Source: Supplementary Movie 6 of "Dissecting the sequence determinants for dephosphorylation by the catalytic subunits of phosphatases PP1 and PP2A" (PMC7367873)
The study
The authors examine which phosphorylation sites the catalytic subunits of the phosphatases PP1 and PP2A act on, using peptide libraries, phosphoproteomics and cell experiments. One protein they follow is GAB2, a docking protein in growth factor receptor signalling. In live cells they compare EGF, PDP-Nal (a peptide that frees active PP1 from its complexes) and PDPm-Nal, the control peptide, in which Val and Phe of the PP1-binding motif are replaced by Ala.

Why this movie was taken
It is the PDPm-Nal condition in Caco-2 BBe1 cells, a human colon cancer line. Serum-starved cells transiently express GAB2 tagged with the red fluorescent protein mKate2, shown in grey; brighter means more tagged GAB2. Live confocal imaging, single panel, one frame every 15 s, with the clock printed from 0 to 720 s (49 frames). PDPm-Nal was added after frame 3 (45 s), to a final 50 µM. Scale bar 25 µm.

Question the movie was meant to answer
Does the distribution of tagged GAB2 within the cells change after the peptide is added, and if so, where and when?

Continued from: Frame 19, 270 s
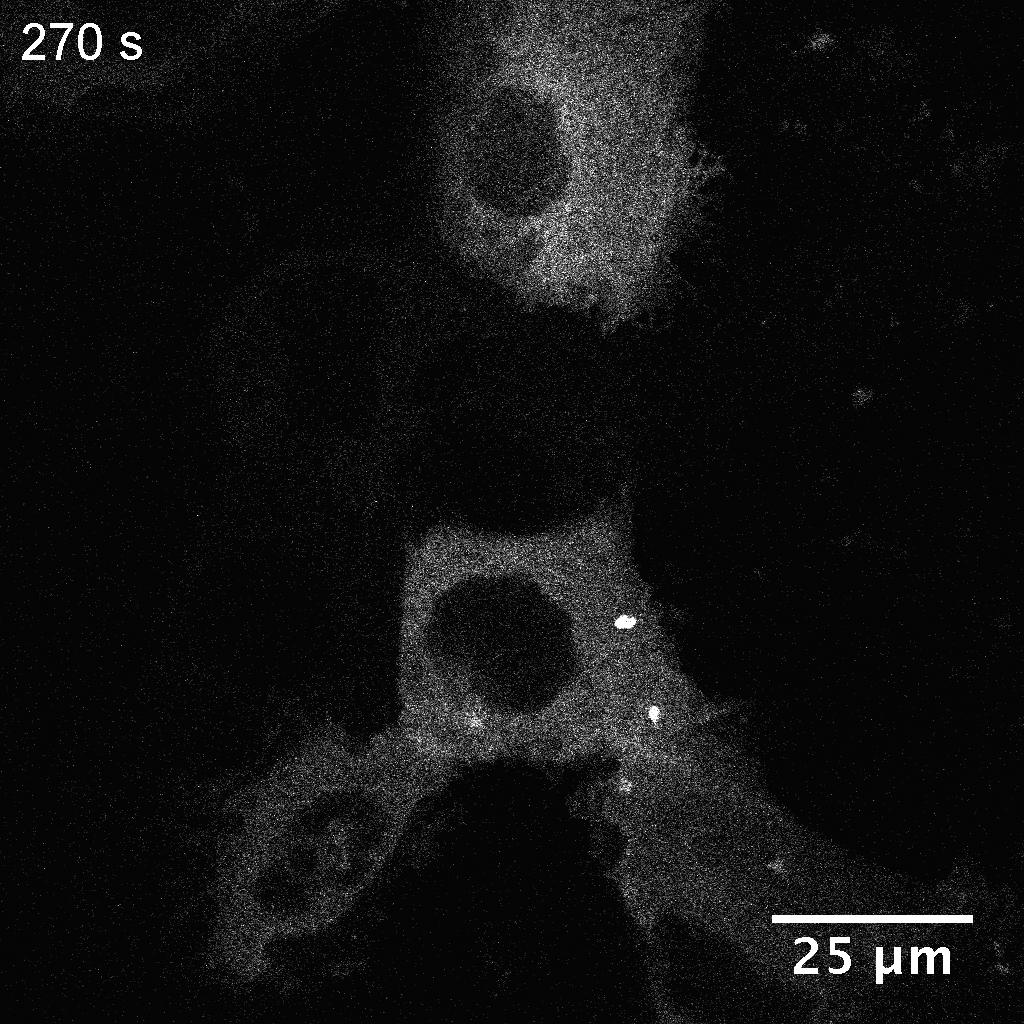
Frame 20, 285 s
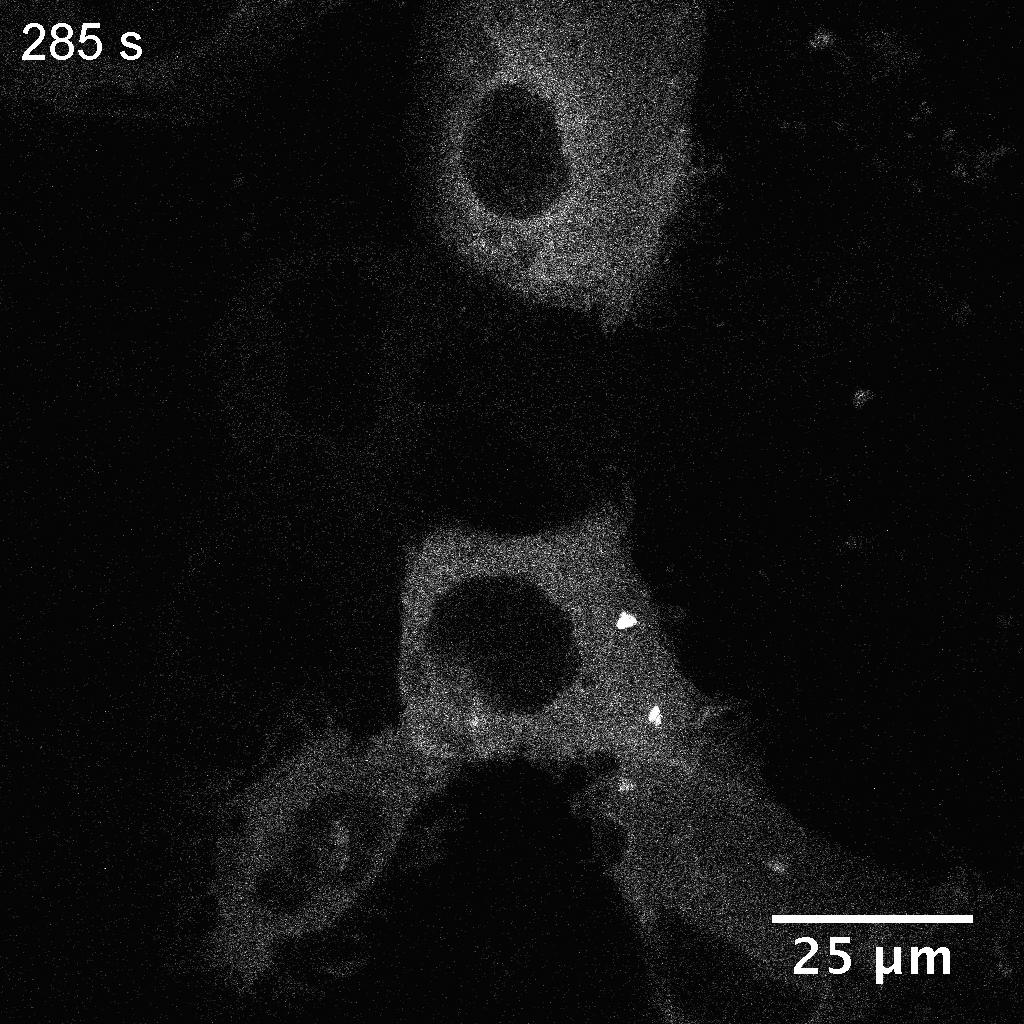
GAB2 stays cytosolic 240 s after PDPm-Nal addition, with no continuous rim in any cell, so PDPm-Nal still gives no visible docking.

The upper cell's nucleus is dark and sharply outlined again, its dim flank refills with GAB2, its cytosol returns to its earlier level and its spikes shrink to faint traces, all within 15 s. This reverses the 270 s change as a set, supporting a section that moved and came back rather than GAB2 entering and leaving the nucleus. True spike retraction could add to the loss. The lower-left nucleus holds a brighter internal streak, possibly a cytoplasmic fold into the nucleus; that is a guess.

The central cell's large body changes from elongated to roughly triangular, while the spot near the lower-right neighbour stays bright and tilts slightly. Both remain in place, as expected for clustered vesicles or protein clumps jostling locally, not for GAB2 being released to the membrane.

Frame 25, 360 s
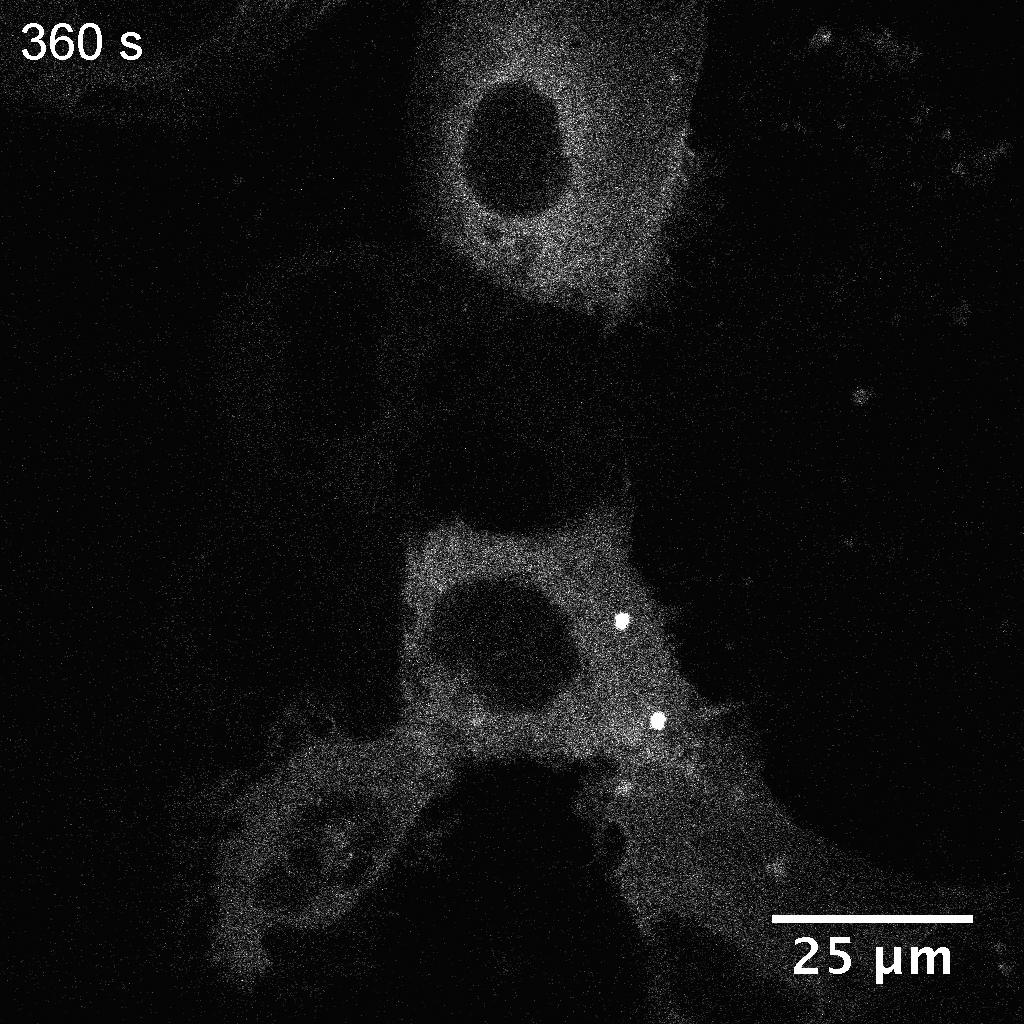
GAB2 remains cytosolic 315 s after nominal peptide addition. The upper and central nuclei still exclude it, and no cell has gained a continuous rim, so the control peptide has yet to cause visible docking.

The steadiest motion is in the central cell's two bright bodies. The one near the lower-right neighbour turns from upright through oblique at 300 s to nearly sideways by 315 to 330 s, then tilts again and looks fuller and rounder by 360 s. The other compacts from a triangle to a near-round body. Each stays within about a micrometre of its site, so these are probably tethered vesicle clusters or protein clumps tumbling and packing together. The fuller spot could mean coalescence, but saturation prevents reading it as more GAB2.

The upper cell's ruffling margin regains only short spikes and a thin bright edge segment, within its pre-peptide range. The lower-left nucleus's streak breaks into dots, making the single cytoplasmic fold suggested earlier less secure.

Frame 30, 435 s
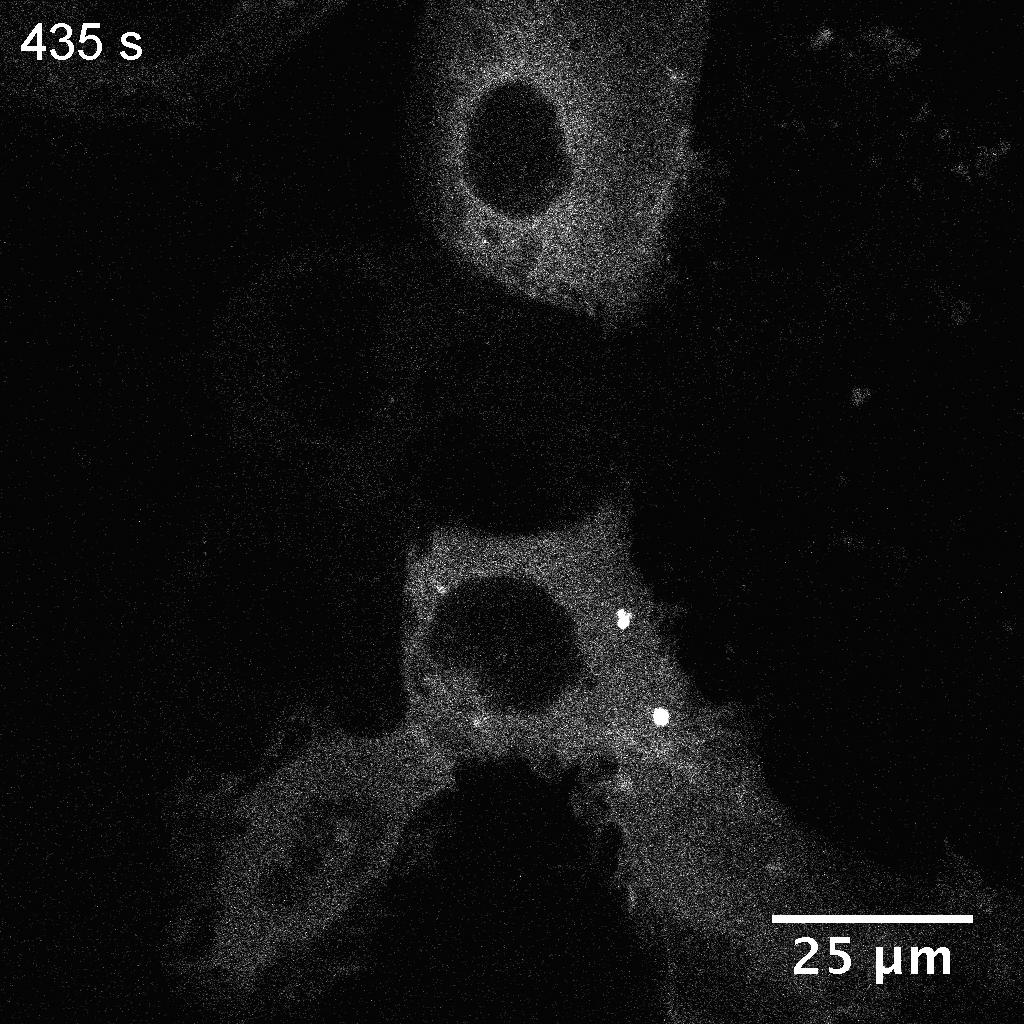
GAB2 remains cytosolic 390 s after nominal peptide addition. The upper and central nuclei still exclude it and no cell has a continuous rim, so PDPm-Nal still produces no visible docking.

The central cell's older bright body, compact until 390 s, stretches at 405 s and is lobed again by 435 s. Its earlier merging was therefore probably close packing of vesicles or clumps rather than lasting fusion. The body near the lower-right neighbour instead settles into a round form. A small GAB2 dot beside the central nucleus, faint at 390 s, persists and sharpens by 435 s. It could be an endolysosome or clump entering the section, and one isolated dot is not evidence of a peptide response.

The central cell's margin facing the gap becomes more ragged from 405 s, probably through small actin-based protrusions. At 435 s both lower cells look broader and their nuclei less distinct, which fits a more basal section there better than simultaneous spreading and nuclear import, since the upper nucleus stays sharp.

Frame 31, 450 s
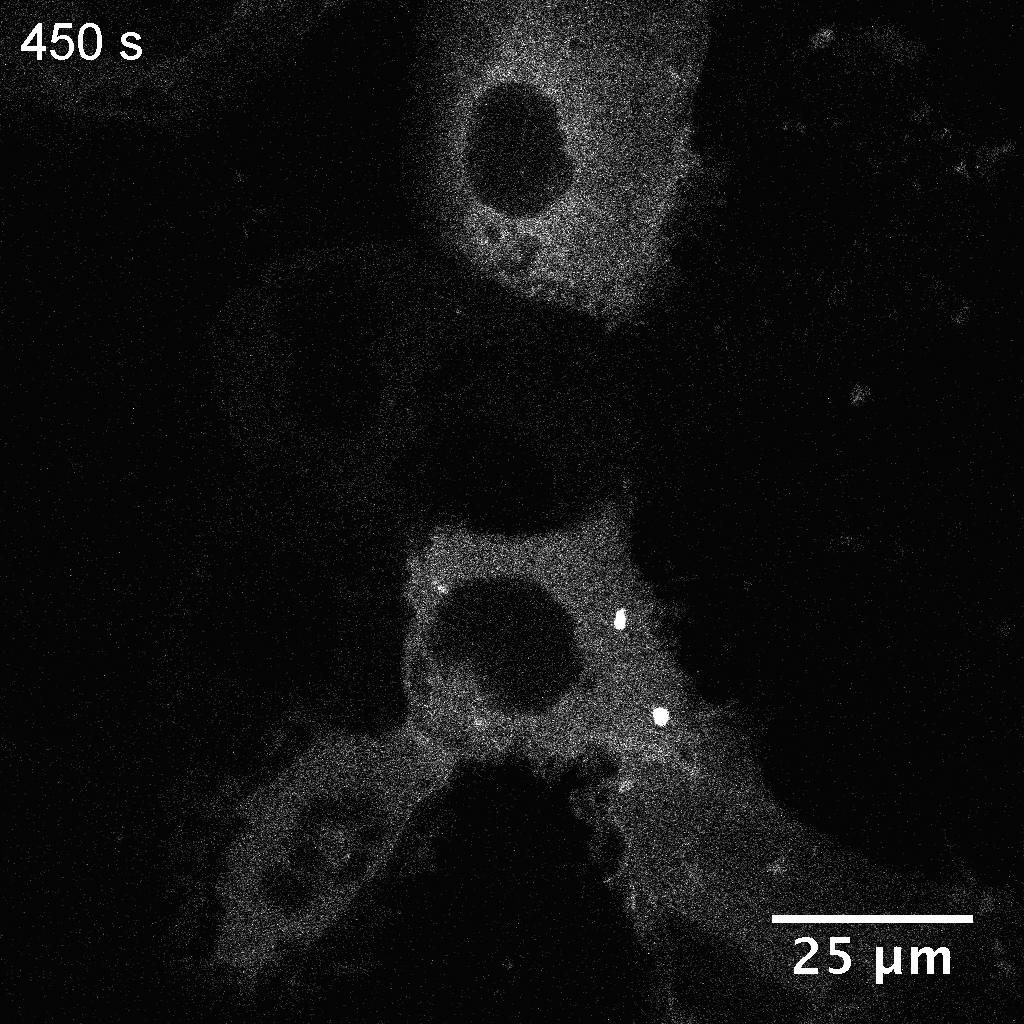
GAB2 remains cytosolic 405 s after nominal peptide addition. The upper and central nuclei still exclude it and no cell has a continuous rim, so PDPm-Nal still gives no visible docking.

The lower-left cell reverses its 435 s appearance within 15 s: its faint outer skirt disappears, its body looks narrower and its nucleus is again partly outlined. This supports the reading that a more basal section, not spreading and nuclear import, produced the earlier change. The upper cell's small GAB2-poor bodies beneath its nucleus also stand out more, probably vacuoles or other organelles that exclude the protein, while its flank away from the ruffles dims, as it has reversibly before.

In the central cell, the older bright body packs its lobes into one upright, elongated shape, whereas the round body near the lower-right neighbour barely changes. The dot beside the nucleus persists in place, so it is a real structure rather than noise, but it has recruited no visible neighbours.

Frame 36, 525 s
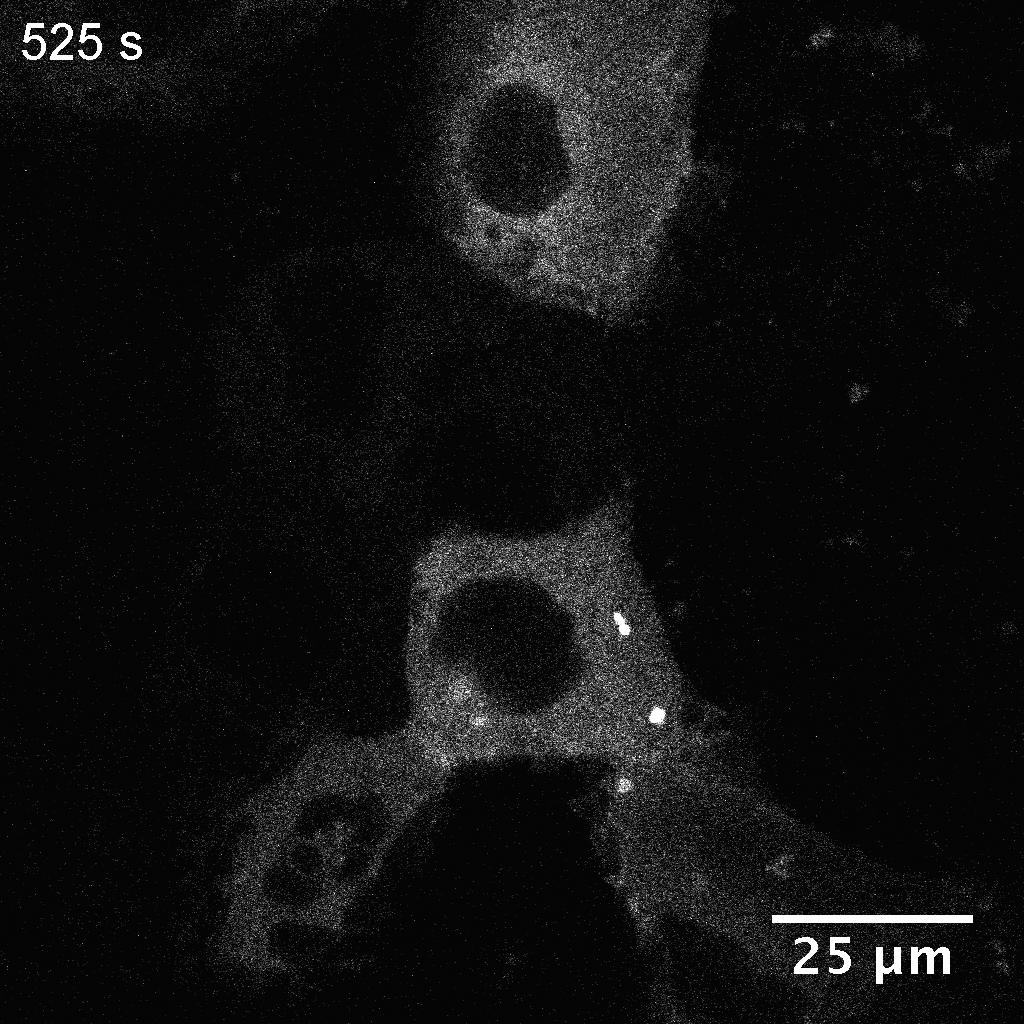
GAB2 remains cytosolic 480 s after PDPm-Nal addition. The upper and central nuclei still exclude it and no cell has a continuous rim. The negative now carries more weight, because at this clock time the companion PDP-Nal movie shows GAB2 gathered along a cell contact and margin.

The lower-left cell opens a GAB2-poor pocket near its far end, small at 465 s and several micrometres wide by 510 s. It could be a bay in the margin that a thin fold partly encloses, or a vacuole. At 525 s this cell's other GAB2-poor compartments sharpen too, the lower-right cell's ragged inner edge recedes, and the central cell's perinuclear patch and the spot at its lower contact brighten. That joint change probably reflects a higher optical section through the lower cells. The other compartments could be a lobed nucleus or vacuoles beside it. The central cell's outer margin smooths earlier, from about 495 s, which fits some real protrusion retraction.

The older bright body shows a tiny satellite at 480 to 495 s, then becomes an oblique pair of lobes by 525 s, supporting loosely tethered vesicles or clumps. The dot beside the central nucleus dims and is not seen at 525 s; the section has shifted in that frame, so its loss is uncertain.

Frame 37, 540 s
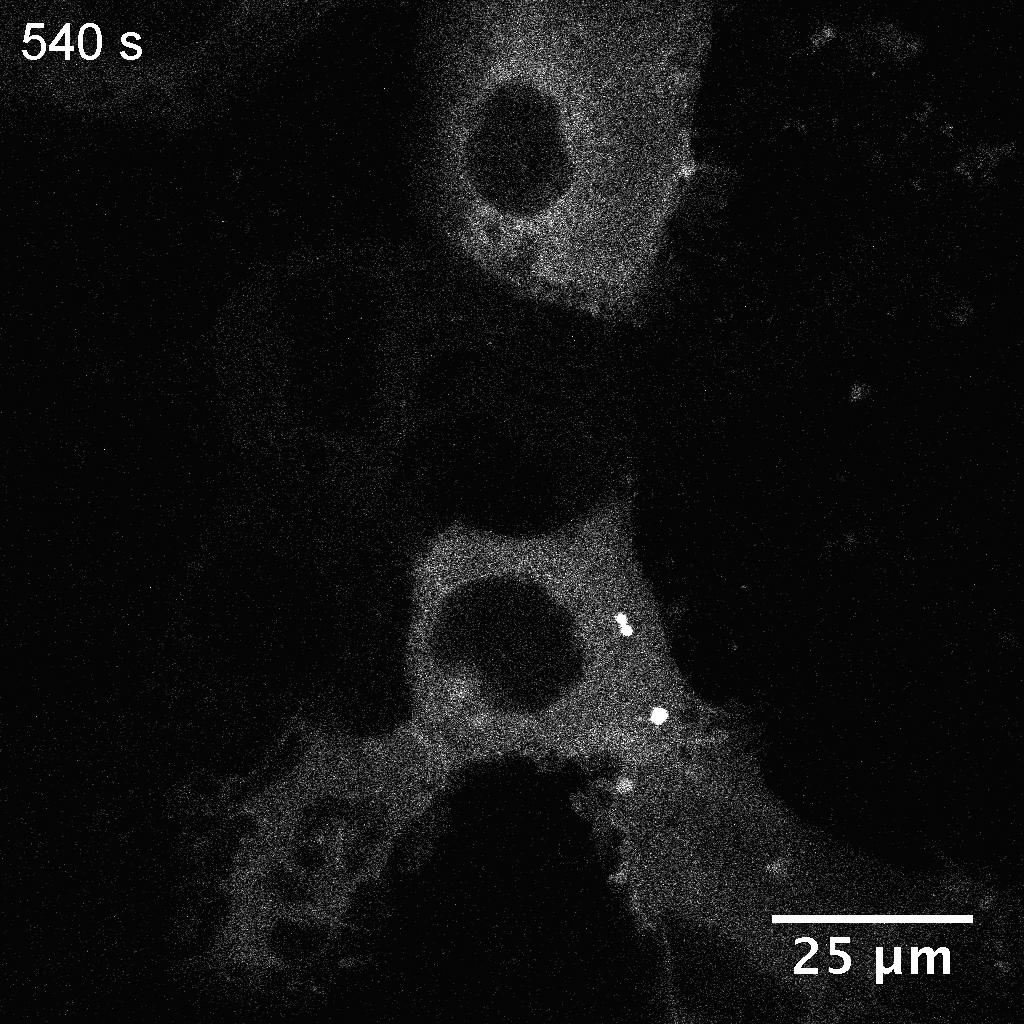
GAB2 remains cytosolic 495 s after nominal peptide addition. The upper and central nuclei still exclude it and no cell has a continuous rim, so PDPm-Nal still produces no visible docking.

The lower cells reverse their 525 s appearance within 15 s. The lower-left cell regains a faint, ragged outer skirt while its GAB2-poor compartments blur, the lower-right cell's frilly inner edge returns, and the central cell's perinuclear patch softens. This supports a section back near the basal protrusions, where thin cell margins come into view, rather than several cells spreading at once. A small GAB2 spot appears on the upper cell's ruffling edge, probably a membrane fold or protrusion tip; a single spot in one frame is not evidence of recruitment.

The central cell's older bright body is now pinched into two round lobes that still touch, consistent with tethered vesicles or clumps. The other body stays round and in place.

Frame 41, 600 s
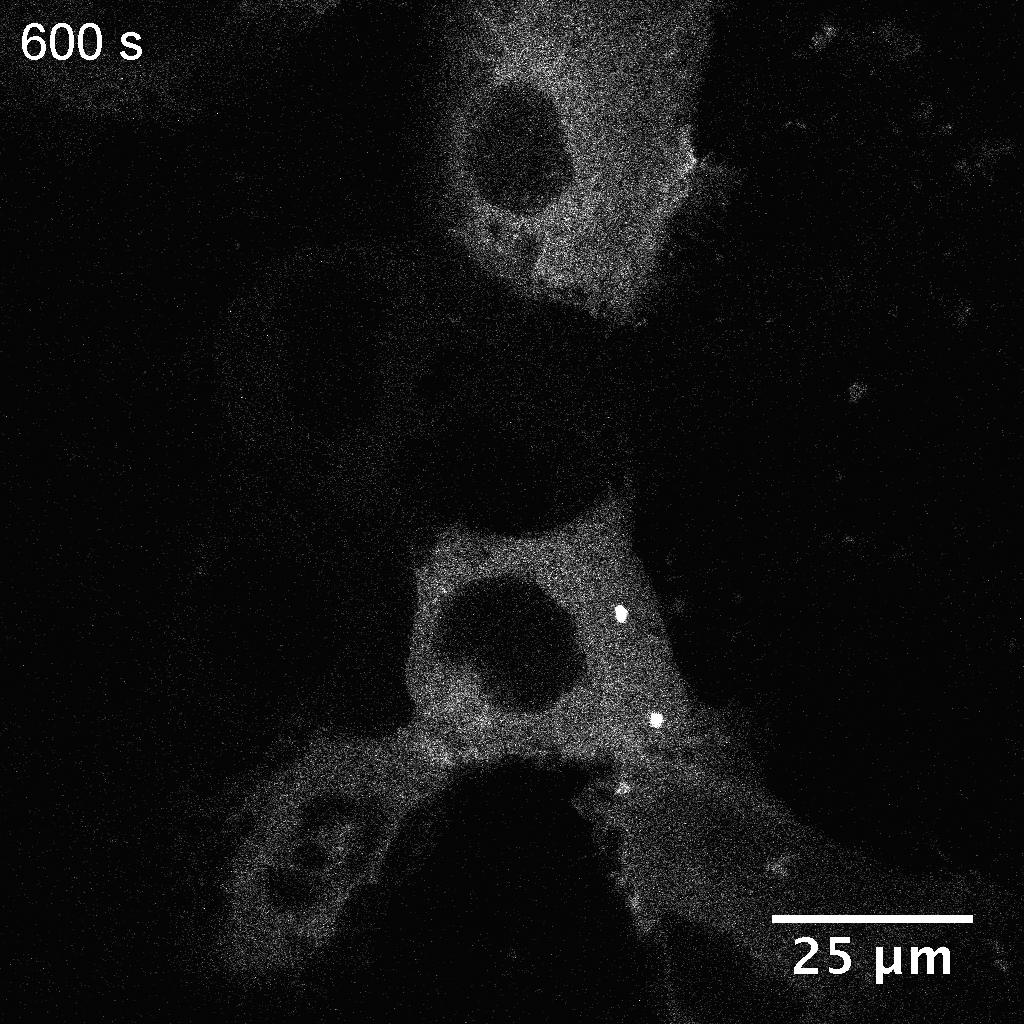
GAB2 remains cytosolic 555 s after PDPm-Nal addition. The upper and central nuclei still largely exclude it and no cell has a continuous rim, so PDPm-Nal still causes no visible docking.

The upper cell's ruffling edge does develop. The spot first seen at 540 s is stronger at 555 s, lengthens along the margin from 570 s and becomes a bent bright segment with fine spikes by 600 s. This probably reflects actin-driven folding, and the pre-peptide cell made similar structures.

At 600 s that cell's opposite flank dims and its nucleus looks less empty, as at 270 s, while the lower-left cell loses its ragged skirt and its compartments sharpen, as at 525 s. Focus can wobble within one slow scan, so these two changes need not share a direction or a cause in the cells. The pocket at the lower-left cell's far end, however, is already narrowing by 585 s and nearly closed at 600 s, probably a real change in its margin.

The central cell's older bright body packs its two lobes together at 570 s, again like tethered vesicles or clumps. Both bodies look smaller at 600 s, probably because the section has moved partly off them rather than because they released GAB2.

